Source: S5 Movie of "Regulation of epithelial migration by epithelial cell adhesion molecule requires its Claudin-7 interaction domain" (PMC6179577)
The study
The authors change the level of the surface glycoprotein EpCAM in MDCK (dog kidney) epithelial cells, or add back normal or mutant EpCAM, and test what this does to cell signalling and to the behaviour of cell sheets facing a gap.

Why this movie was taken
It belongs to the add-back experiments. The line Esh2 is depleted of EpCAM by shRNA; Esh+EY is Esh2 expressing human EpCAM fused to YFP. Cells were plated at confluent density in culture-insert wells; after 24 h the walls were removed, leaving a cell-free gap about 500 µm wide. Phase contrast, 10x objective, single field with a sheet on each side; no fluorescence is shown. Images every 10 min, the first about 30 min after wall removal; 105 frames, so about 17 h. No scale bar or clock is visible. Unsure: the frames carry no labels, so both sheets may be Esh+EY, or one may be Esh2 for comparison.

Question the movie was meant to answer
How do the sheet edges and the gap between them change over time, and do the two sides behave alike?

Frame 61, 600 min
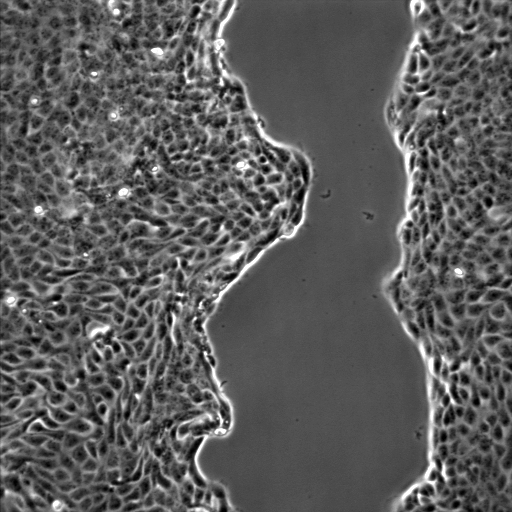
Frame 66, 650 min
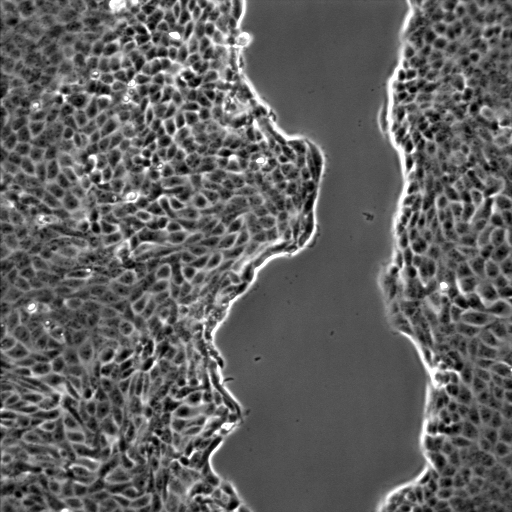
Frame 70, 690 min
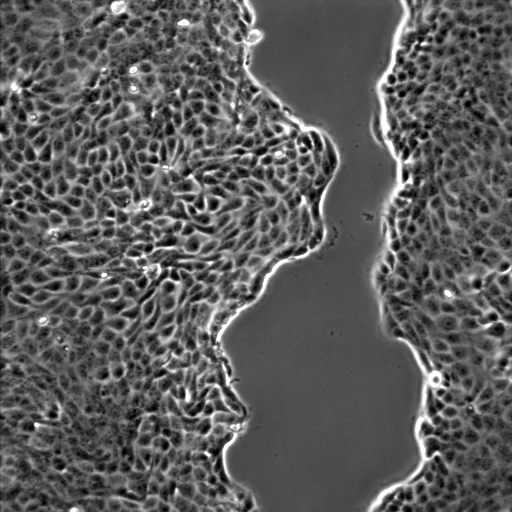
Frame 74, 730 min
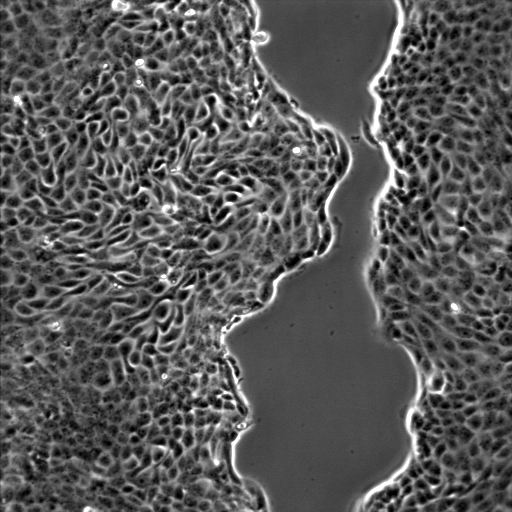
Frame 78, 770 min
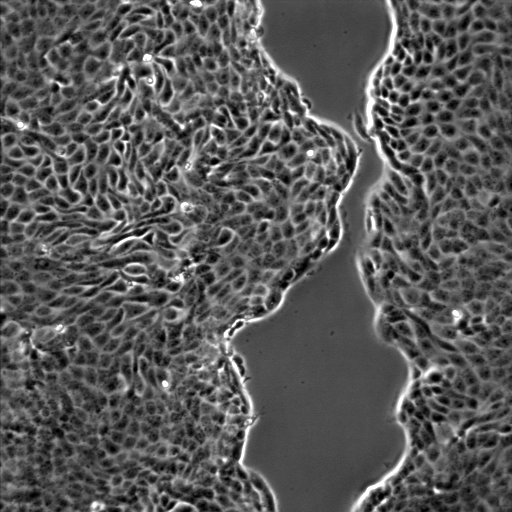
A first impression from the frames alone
A regional change of cell-layer state appears to travel through the raggeder sheet faster than its cells move. Seen: patches of sharply outlined, coarse-looking cells coexist with patches of finely textured, low-contrast cells, and the border between them moves. The upper rear is low contrast at 560-620 min and sharp again by 650 min. Low contrast then fills the lower rear by about 740 min and spreads upward past the feeding stream by 920-950 min. Only an upper patch stays sharp at 950-970 min, and it is gone by 1010 min. By eye, the border covers a few hundred micrometres in about 4 h, which is faster than the 20-35 µm/h measured for particles. Inference: this would be a travelling change in height, doming, spreading or density, not cells simply carried along. The notes first read sharp outlines as compression, then as stretch relief, and could not settle it. In other MDCK work, contraction, density and ERK signals travel as waves. A link to those waves here is a guess.

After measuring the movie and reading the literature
Stretch-and-speed wave crosses a moving cell sheet
In one sheet of dog kidney cells lacking EpCAM, patches of sharply outlined cells were the faster and less crowded ones, and this state spread along the sheet several times faster than the cells moved, resembling speed and density waves already known in such sheets.

Two claims need separating by count. Sharp texture goes with fast movement in 10 of 10 sheets. A clear travelling wave of that texture is seen in 1 of 10, this one. Cell height, segmented area and ERK activity could not be tested, and the timing of the steepest contrast loss gave no significant front speed.

The raggeder sheet is the EpCAM-depleted line Esh2, labelled on the left in Fig 8B. Its sharp and dull patches coexist in single frames and change places between about 9 and 16 hours. Focus or lamp changes would not do this, and spots stuck in the gap stay still.

Where outlines are sharp, cells are faster (r=0.64) and counted as less crowded (r=-0.51). Expansion precedes peak sharpness by about an hour and compression follows by half an hour. This favours sharp as stretched and dull as compressed. The count is read from texture, and its sign was not stable before frame 57 without detrending, so this is good support rather than proof.

A pulse of downward motion climbs the rear at about 170 µm/h, while cells move at about 25 µm/h. Bright particles tracked separately give the same order. Contrast also climbs, at about 215 µm/h and above its null. Against a simple wave, contrast hardly shifts over 20-30 minutes and is predicted slightly better along cell paths than at fixed points. A wave plus carried patches fits best.

The nearest paper opened, Tlili and colleagues, reports velocity waves in MDCK sheets with density in opposite phase, over patches carried by the flow. What is left is direction, mostly along the edge, and readability from plain texture. Zaritsky and colleagues saw linked acceleration and stretching waves. ERK waves exist in MDCK cells, but a link here is a guess.

The facing sheet shows a similar climbing pulse, and sideways motions match across the gap (r=0.62), already before contact. That is 1 of 5 movies, with many pairs tested; coincidence or a connection outside the field is more likely than signalling.

The source passages and figures examined report area gained at 6 hours, not waves. Verdict: observation confirmed; interpretation partly supported, since the state change outruns the cells in one sheet, its border is not a clean front, and its cause is untested.

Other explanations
1. Patches only carried by cells: about 10% as the whole account. For: path prediction slightly beats fixed-point; short-lag contrast does not shift; no clean drop front. Against: slope-stack contrast speed 215 v cells 25.5 µm/h.
2. Separate patches that sharpen and fade in turn, looking like travel without one wave: about 10%. For: patchy border, 1 of 10 sheets. Against: the velocity pulse crosses the whole rear in order.
3. Focus or illumination: about 3%. Against: sharp and dull coexist and follow speed; stuck spots still.
4. Velocity-measurement error: about 2%. Against: r unchanged at good match; match quality is lower, not higher, where contrast is high (-0.36); particles agree.
5. ERK wave as co-driver: cannot be tested here. EpCAM loss raises bulk phospho-ERK, a population blot only.
6. Shared or outside drive: right-sheet vy also climbs (116 µm/h) and left-right vy correlate r=0.62 (0 of 400 shuffles as high), already before contact (frames 3-50, r=0.48, p=0.01). One movie of 5; S1, S2, S3 none; S6 only a brief match (frames 46-72, r=0.28, p=0.01) that vanishes over 46-102. Many pairs tested. vx and late contrast do not match. Stage motion excluded.
7. Crowding by division explains the slow overall contrast decline, not re-sharpening (inference).

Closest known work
PMC5990758 (Tlili 2018; opened, passages), nearest: MDCK strips; velocity waves run back from the front with density in phase opposition, beside density patches carried with cells. Same: wave faster than and opposed to cell motion, speed anti-phase with density. Differs: their waves are periodic (~2 h, ~10 µm/min), front-to-rear, with division blocked. What is left as new: travel largely along the edge (~3 µm/min), one event in an EpCAM-depleted sheet, and plain phase texture as the readout.
PMC4109844 (Zaritsky 2014; opened, passages): coinciding backward waves of acceleration and stretching in wound assays under HGF/SF. Differs in direction and cue.
PMC8548211 (Lin 2021; opened, passages): ERK waves from leader to follower MDCK cells; no ERK readout here.
PMC7235313 (not opened; abstract opening only): model of a motility wave from the edge.

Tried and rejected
Frame-by-frame maps of density and divergence gave unstable signs; time-detrended lagged correlations were used instead. Local pattern-shift matching hit its search limit in 151 of 333 windows. Space-time peaks reached the search border at long lags and did not move at short ones for contrast. Steepest-drop timing of contrast gave no significant speed. Area integrated along paths was noisy and not relied on. Stage movement rejected. An EpCAM-specific effect rejected.

